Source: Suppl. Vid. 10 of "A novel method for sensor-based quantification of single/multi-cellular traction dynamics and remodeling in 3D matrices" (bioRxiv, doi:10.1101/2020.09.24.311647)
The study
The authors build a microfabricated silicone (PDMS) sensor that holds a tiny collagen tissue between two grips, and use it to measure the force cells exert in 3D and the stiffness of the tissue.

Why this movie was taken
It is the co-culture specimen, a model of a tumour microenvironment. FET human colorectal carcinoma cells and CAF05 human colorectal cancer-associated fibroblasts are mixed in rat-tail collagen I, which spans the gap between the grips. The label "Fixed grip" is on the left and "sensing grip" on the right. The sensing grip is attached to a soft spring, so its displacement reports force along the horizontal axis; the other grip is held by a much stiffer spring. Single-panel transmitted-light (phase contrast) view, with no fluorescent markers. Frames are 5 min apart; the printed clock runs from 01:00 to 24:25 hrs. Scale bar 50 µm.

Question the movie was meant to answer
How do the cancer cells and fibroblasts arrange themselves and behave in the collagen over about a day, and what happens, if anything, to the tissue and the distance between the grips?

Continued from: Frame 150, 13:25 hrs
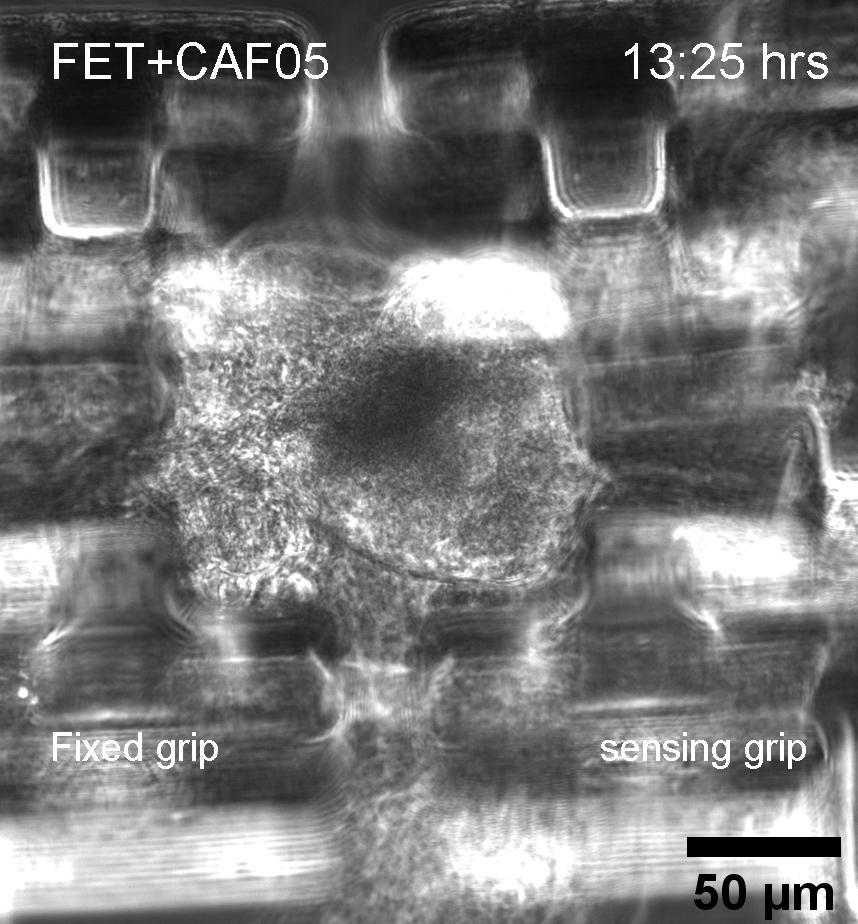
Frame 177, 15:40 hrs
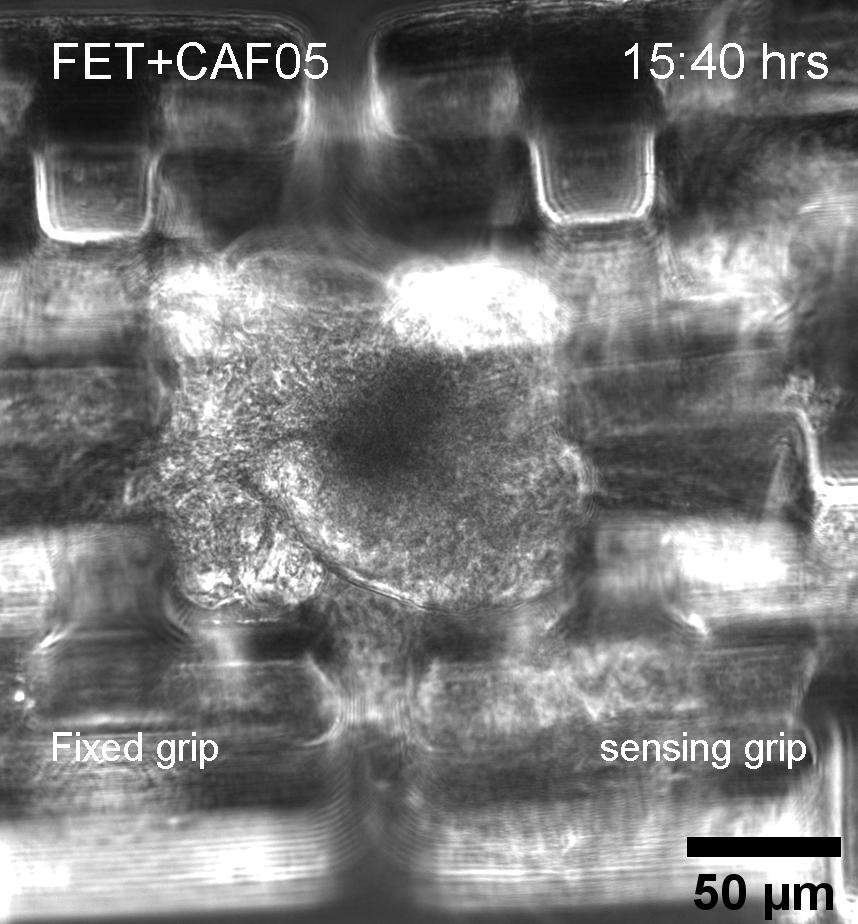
Contraction resumes at a slow pace: over 135 minutes the gap narrows by about 2–2.5 µm. The sensing grip moves nearly 4 µm, but the fixed grip drifts about 1 µm the same way. The pull is not even, with a small gain just after 13:25, a slow middle, and a quickening after 15:30. The 13:25 step therefore did not end tension.

The dense mass keeps its own border. Its front beside the lobed group, blurred earlier, returns as a sharp crescent from about 14:30, and rounded units about 20 µm wide stand out against it, so my reading that the two groups were fusing now looks doubtful; overlap or focal drift fits better. The lower margin advances a further 7–9 µm as a smooth arc, suggesting a cohesive body under cortical tension. Its pointed attachment at the sensing grip draws in and rounds off by about 13:55, soon after the step that slackened it, perhaps as a local anchor releases. The grip does not spring back, so other attachments carry the load.

Outside the tissue, granular material leaves the lower channel and gathers over the lower sensing grip, most strongly after 15:20. This is probably a loose collagen sheet retracting, though passive drift is possible.

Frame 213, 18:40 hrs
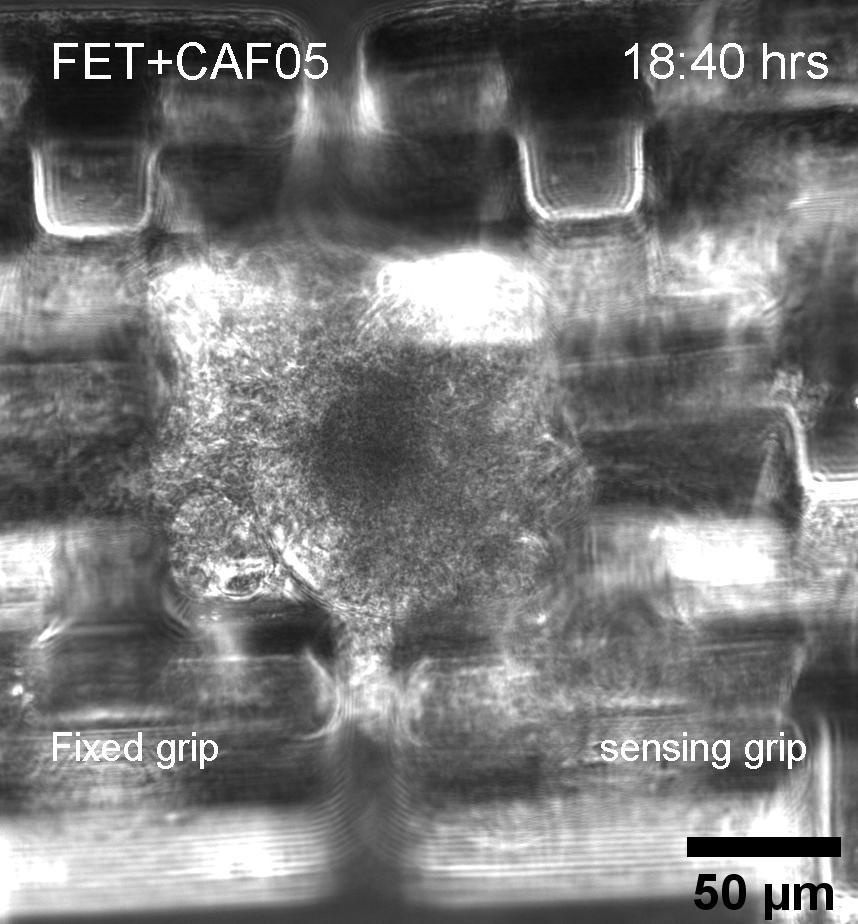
The tissue keeps contracting, narrowing the gap by about 3–3.5 µm over 180 minutes, but in two bouts and not as a steady creep. About 1 µm comes by 16:00 and roughly 2 µm more between 17:10 and 17:50, with near standstill between and afterwards. At each standstill the cells' pull and the spring are in balance, so each bout probably marks added pull, or matrix that yields to the same pull.

The dense mass changes from a cohesive, smooth-edged body into one that engages its surroundings. Its lower arc is intact at 16:10, but by 16:40 the half nearer the sensing grip breaks up, and by 17:10 the mass narrows into a granular neck about 20 µm wide in the channel between the grips, just as the second bout begins. Cells and collagen may be squeezed into the gap, or cells may be spreading along the matrix there; focal drift could erase part of the margin, but the neck persists to 18:40. Its filling reverses the earlier withdrawal, and material over the lower sensing grip thins, so stable retraction of a collagen sheet now looks doubtful.

The faint outer arc above the tissue fades by 17:40, consistent with compaction or focus change. The fixed-side group keeps rounded outlines.

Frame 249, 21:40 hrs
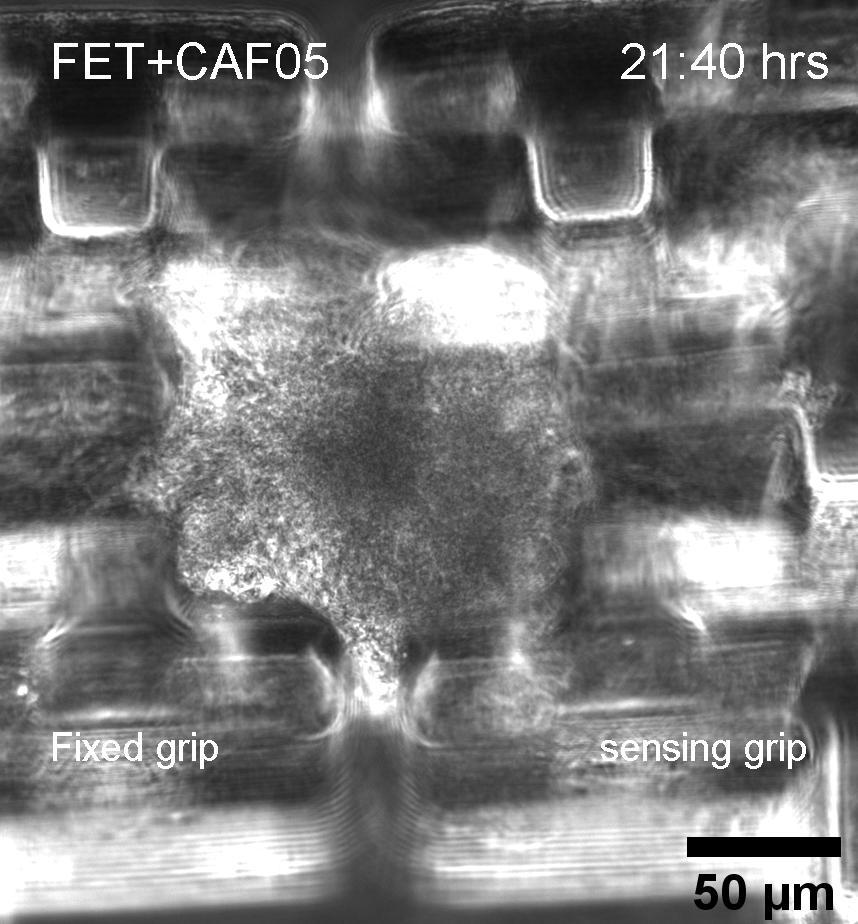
The tissue gives back some of its shortening, the first clear relaxation so far. The gap holds still until 20:50, then widens by about 2–2.5 µm by 21:10. The lengthening is spread through the whole tissue, and the material beside each grip keeps pace with that grip, so slip at an attachment fits poorly and a general drop in pull fits better. At the onset, however, both grips jump about 2 µm sideways together and the light dips briefly, so something may have disturbed the specimen or its conditions. Within half an hour the gap starts to narrow again, by about half a micrometre to 21:40, so the cells are still pulling.

Meanwhile the cells form one compact body. The refractile ring in the fixed-side group fades after 19:10, and the crescent separating it from the dense mass disappears; by 20:40 a single concave margin runs into the neck, which persists. This revives the fusion I had doubted, since a sharp outer edge argues against simple defocus. Loose material over the lower sensing grip clears, leaving a tighter border with a small rounded bulge, perhaps cells or collagen gathered inward.

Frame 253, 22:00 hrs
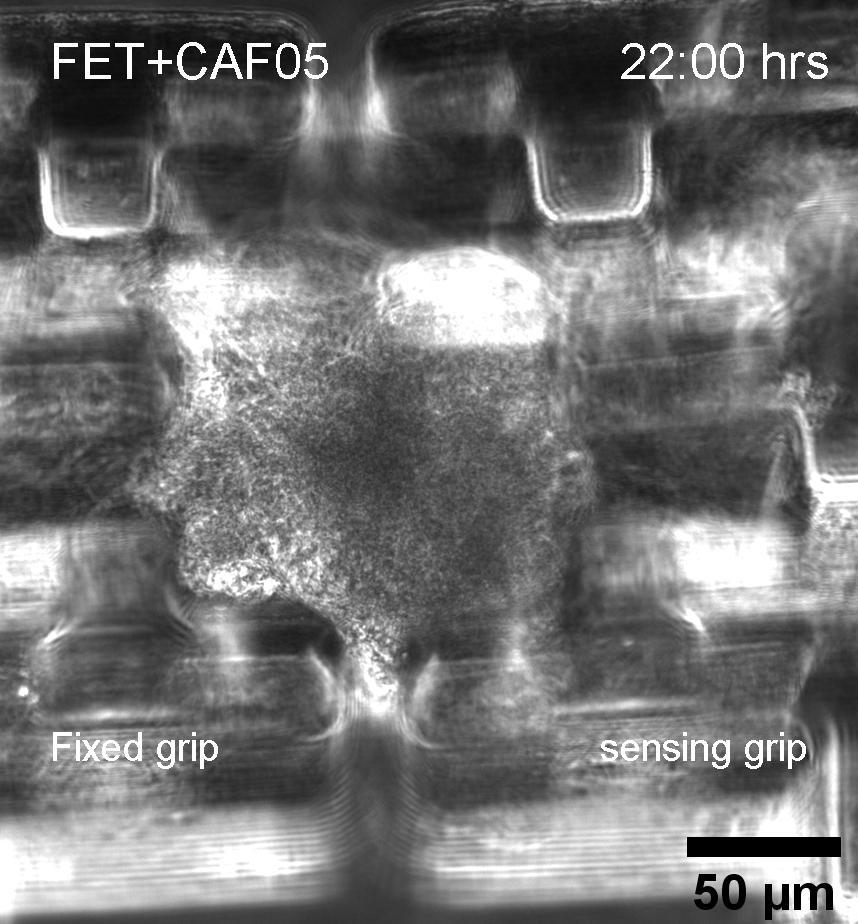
The tissue is slowly winning back the length it lost. Over these 20 minutes the gap narrows by about 0.3–0.5 µm, continuing a creep that has recovered roughly 1 µm, nearly half of the earlier lengthening, since about 21:15. The cells therefore still pull through attachments that hold, and their pull slightly outpaces what the relaxation left behind. This argues against ongoing detachment or a progressive collapse of actomyosin tension, and fits a temporary drop in pull that is now recovering.

The merged body keeps its shape. Its single concave margin still runs into the granular neck between the grips, and the small rounded bulge beside the sensing grip stays in place. That persistence modestly supports a cohesive aggregate. Granular texture shifts only slightly along the fixed-side border, too little to show cell migration.

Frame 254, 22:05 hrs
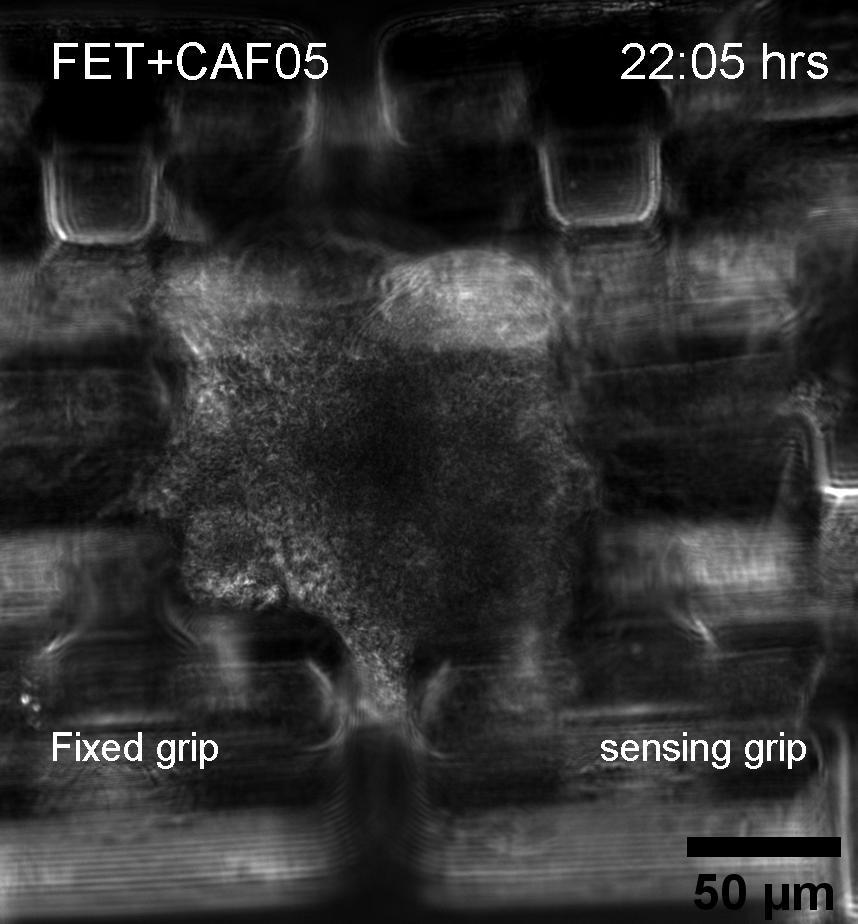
The tissue lengthens again, in one quick step: within five minutes the sensing grip moves about 3 µm outward while the fixed grip shifts less than 1 µm the same way, so the gap really widens by about 2.5–3 µm. This undoes all the recovery since 21:10. The spring pulls the grip back when the cells' pull falls, so actomyosin tension probably dropped abruptly, or an attachment slipped. At the same moment the whole field drops about 2 µm and its light falls to less than half. Similar small drops of the field at 12:00, 18:45 and 19:25 left the gap unchanged, so the lengthening is not an optical artefact. The dimming is new, though, and suggests that something outside the tissue, such as handling or a change of medium or temperature, disturbed the cells; the movie does not show what.

The merged body stretches without visible tearing. Its dome and the small bulge on the sensing side move outward with the grip, while its fixed-side border and the granular neck move less. This graded stretch and the continuous concave margin support a cohesive tissue still bridging both grips. The dimming does not itself indicate cell death or loss.

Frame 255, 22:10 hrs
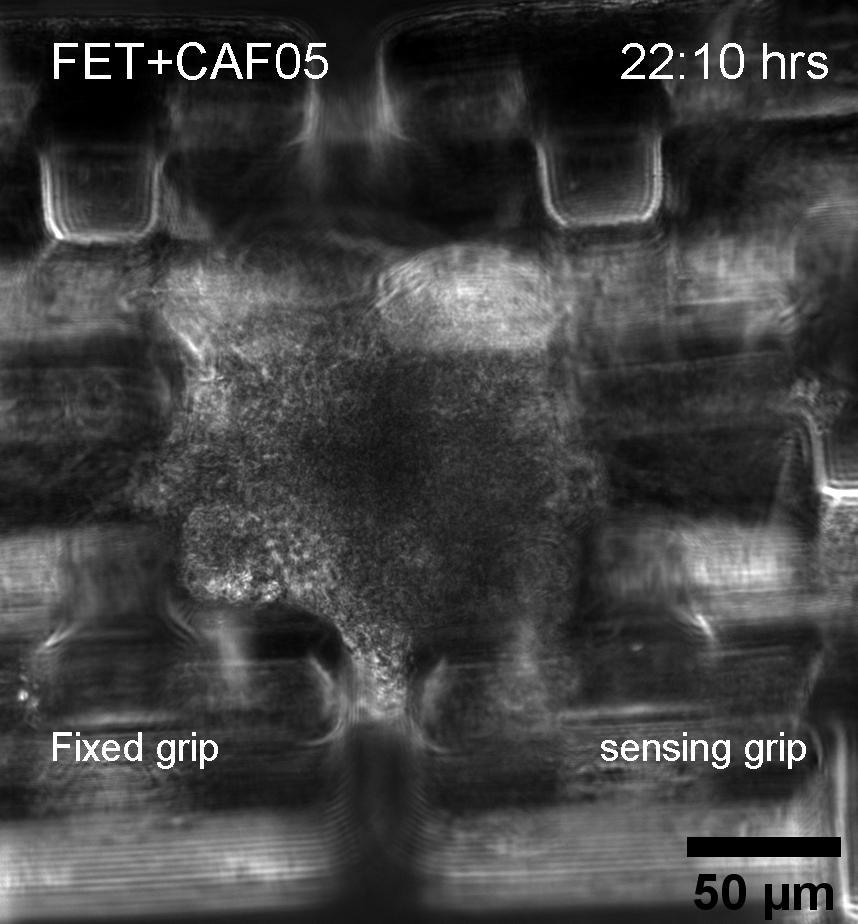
The tissue stays at its new, longer length: over five minutes neither grip shifts by more than about 1 µm, so the cells' pull and the spring are again close to balance after the 22:05 step. The sensing grip neither continues outward nor returns, which argues against runaway detachment. It fits a limited slip or a drop in actomyosin tension, although a disturbance that reset the specimen's position remains possible.

The merged body keeps its concave margin and granular neck, so it still bridges the grips. The bulge on its sensing side now shows a rounded outline about 12–15 µm wide, making a whole cell at the border likelier than loose collagen. Within the fixed-side part, a rounded, cluster-like contour also shows again, suggesting that fusion there may be incomplete. The dome looks about 2 µm larger, but the grip edges change sharpness too, so refocusing probably explains much of this rather than cells swelling or moving.

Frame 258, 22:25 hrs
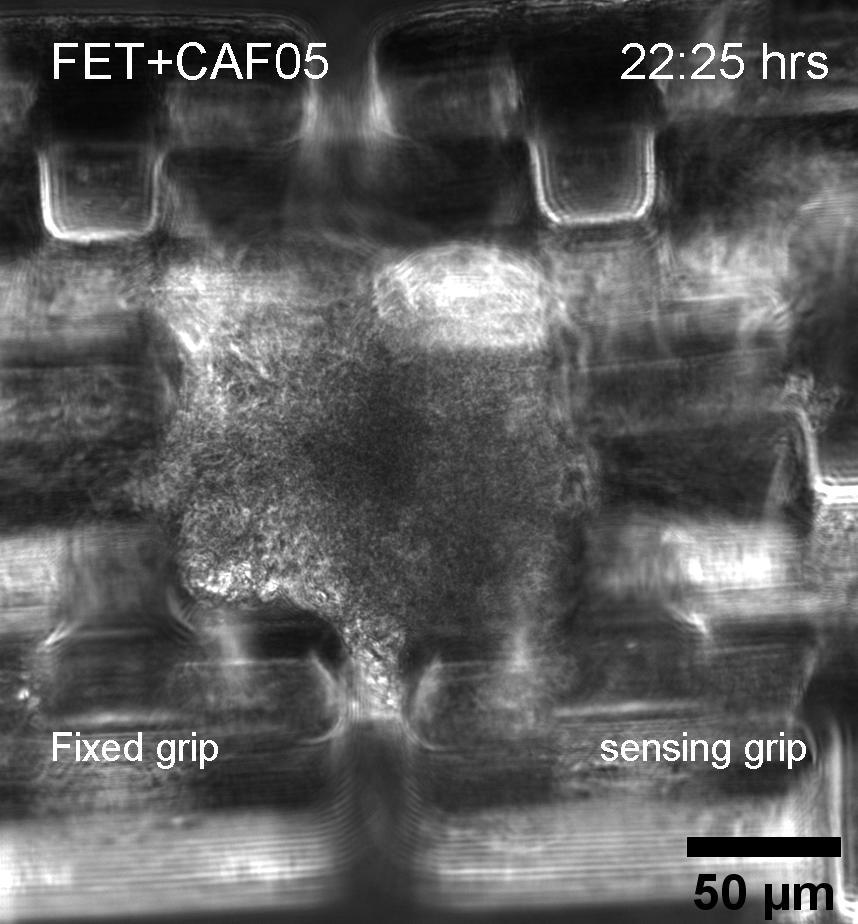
The tissue pulls back most of the length it lost at 22:05. The sensing grip barely moves until 22:15, then speeds up and narrows the gap by about 2 µm by 22:25, while the fixed grip shifts less than 1 µm. The spring can only draw this grip outward, so the return probably reflects renewed actomyosin pull through attachments that still hold. That weakens permanent slip or a lasting fall in tension as explanations for the 22:05 step. In fibroblast microtissues held between flexible pillars, force lost under an external osmotic load likewise returns over about an hour once the load is removed [PMC12187822]. The light is recovering too, which fits a disturbance that is passing, but the field has not moved back to its old position, so a simple optical reversal does not explain the shortening.

The dome and sensing-side border move with the grip, the neck stays filled and the concave margin remains continuous, so the merged body shortens as one tissue. The rounded bulge keeps its outline, still fitting a whole cell. Curved strands beside the dome stand out more clearly, perhaps loaded collagen fibrils or simply better focus.

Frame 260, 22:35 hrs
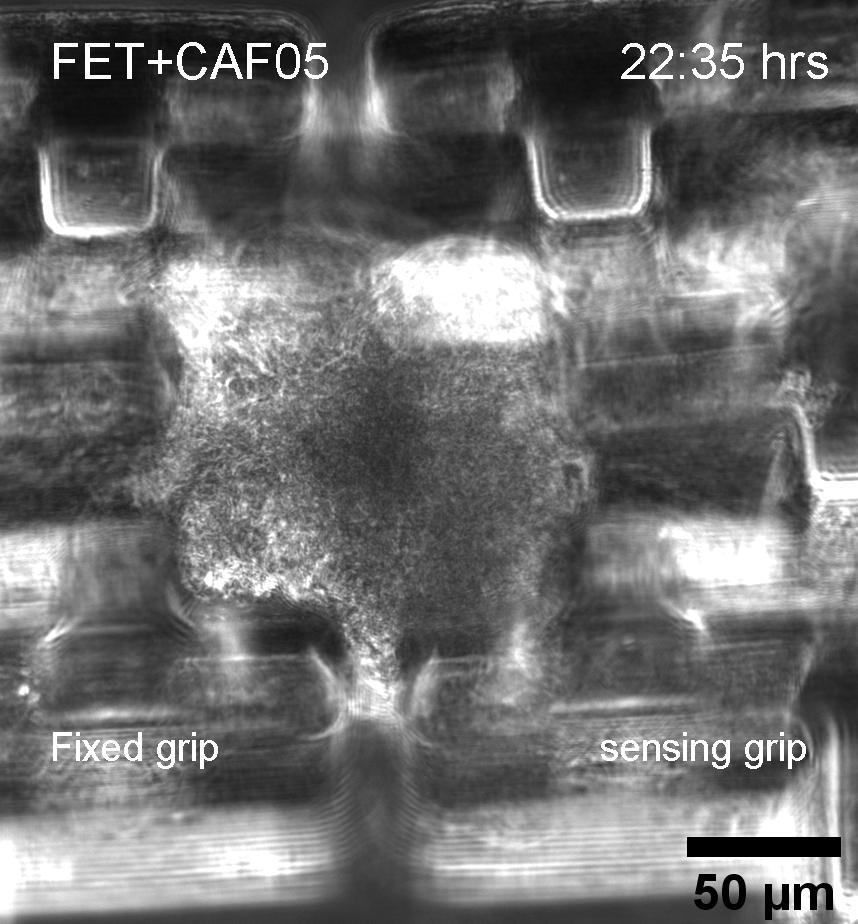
The tissue keeps shortening, at a somewhat slower pace: the gap narrows about 1 µm further in 10 minutes, while the fixed grip stays put. This recovers all of the 22:05 lengthening and slightly more, so the attachments evidently still carry load and a lasting slip now looks unlikely.

The whole field also rises about 1.5 µm and brightens, reversing the drop that came with the lengthening. The grip does not jump with it: shortening runs smoothly from 22:15 through the moment the field returns. The recovery is therefore best read as renewed cell pulling, probably by actomyosin, and not as the specimen settling back into place. The 22:05 loss may still have been set off by an outside disturbance.

The merged body moves with the sensing grip as one piece: its dome and the rounded cell-like bulge follow, the neck stays filled, and the concave margin stays continuous. The dome's much greater brightness is probably optical, since its outline hardly changes. No individual cell visibly migrates.

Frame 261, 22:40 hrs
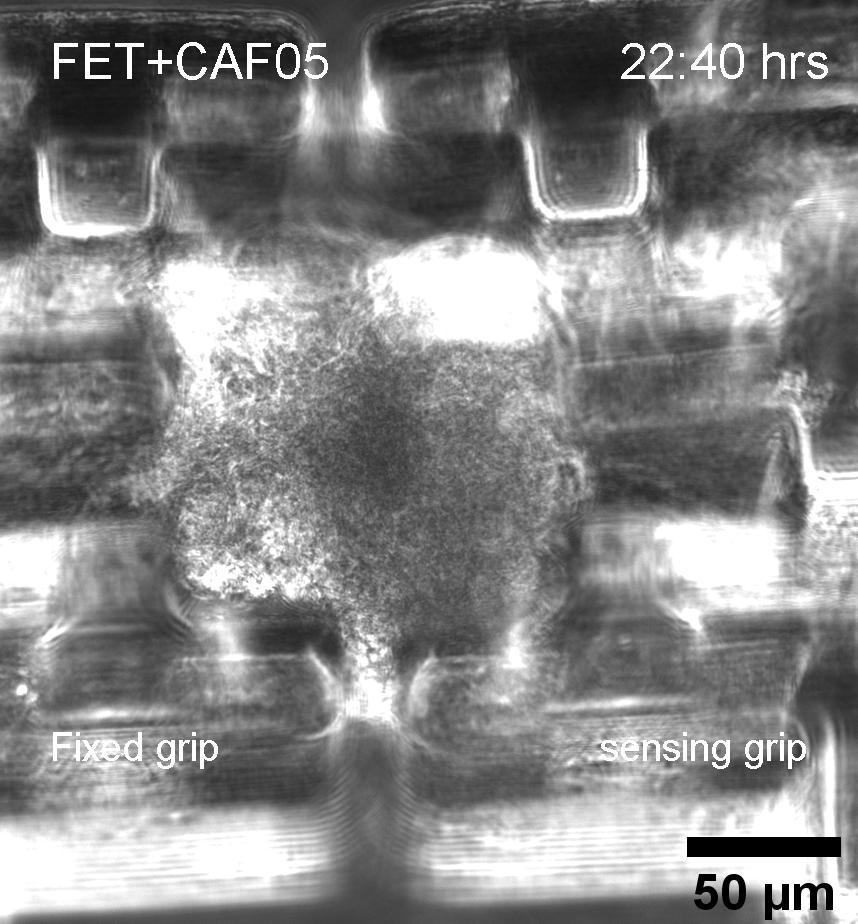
The tissue keeps shortening: in five minutes the gap narrows by another half micrometre, the same pace as over the previous 10 minutes, although the fixed grip also drifts slightly. The gap is now clearly narrower than before the 22:05 step, so the cells have done more than restore their lost length. Sustained actomyosin pull explains this better than passive settling after a disturbance, and there is no sign yet of balance with the spring.

The merged body keeps its dome, concave margin, filled neck and rounded cell-like bulge, so it still bridges the grips as one tissue. A faint rounded contour shows more clearly along its lower sensing-side border, perhaps a cell at the surface. However, brightness rises over the cell-free grips as well, so better contrast is likelier than new spreading or migration.

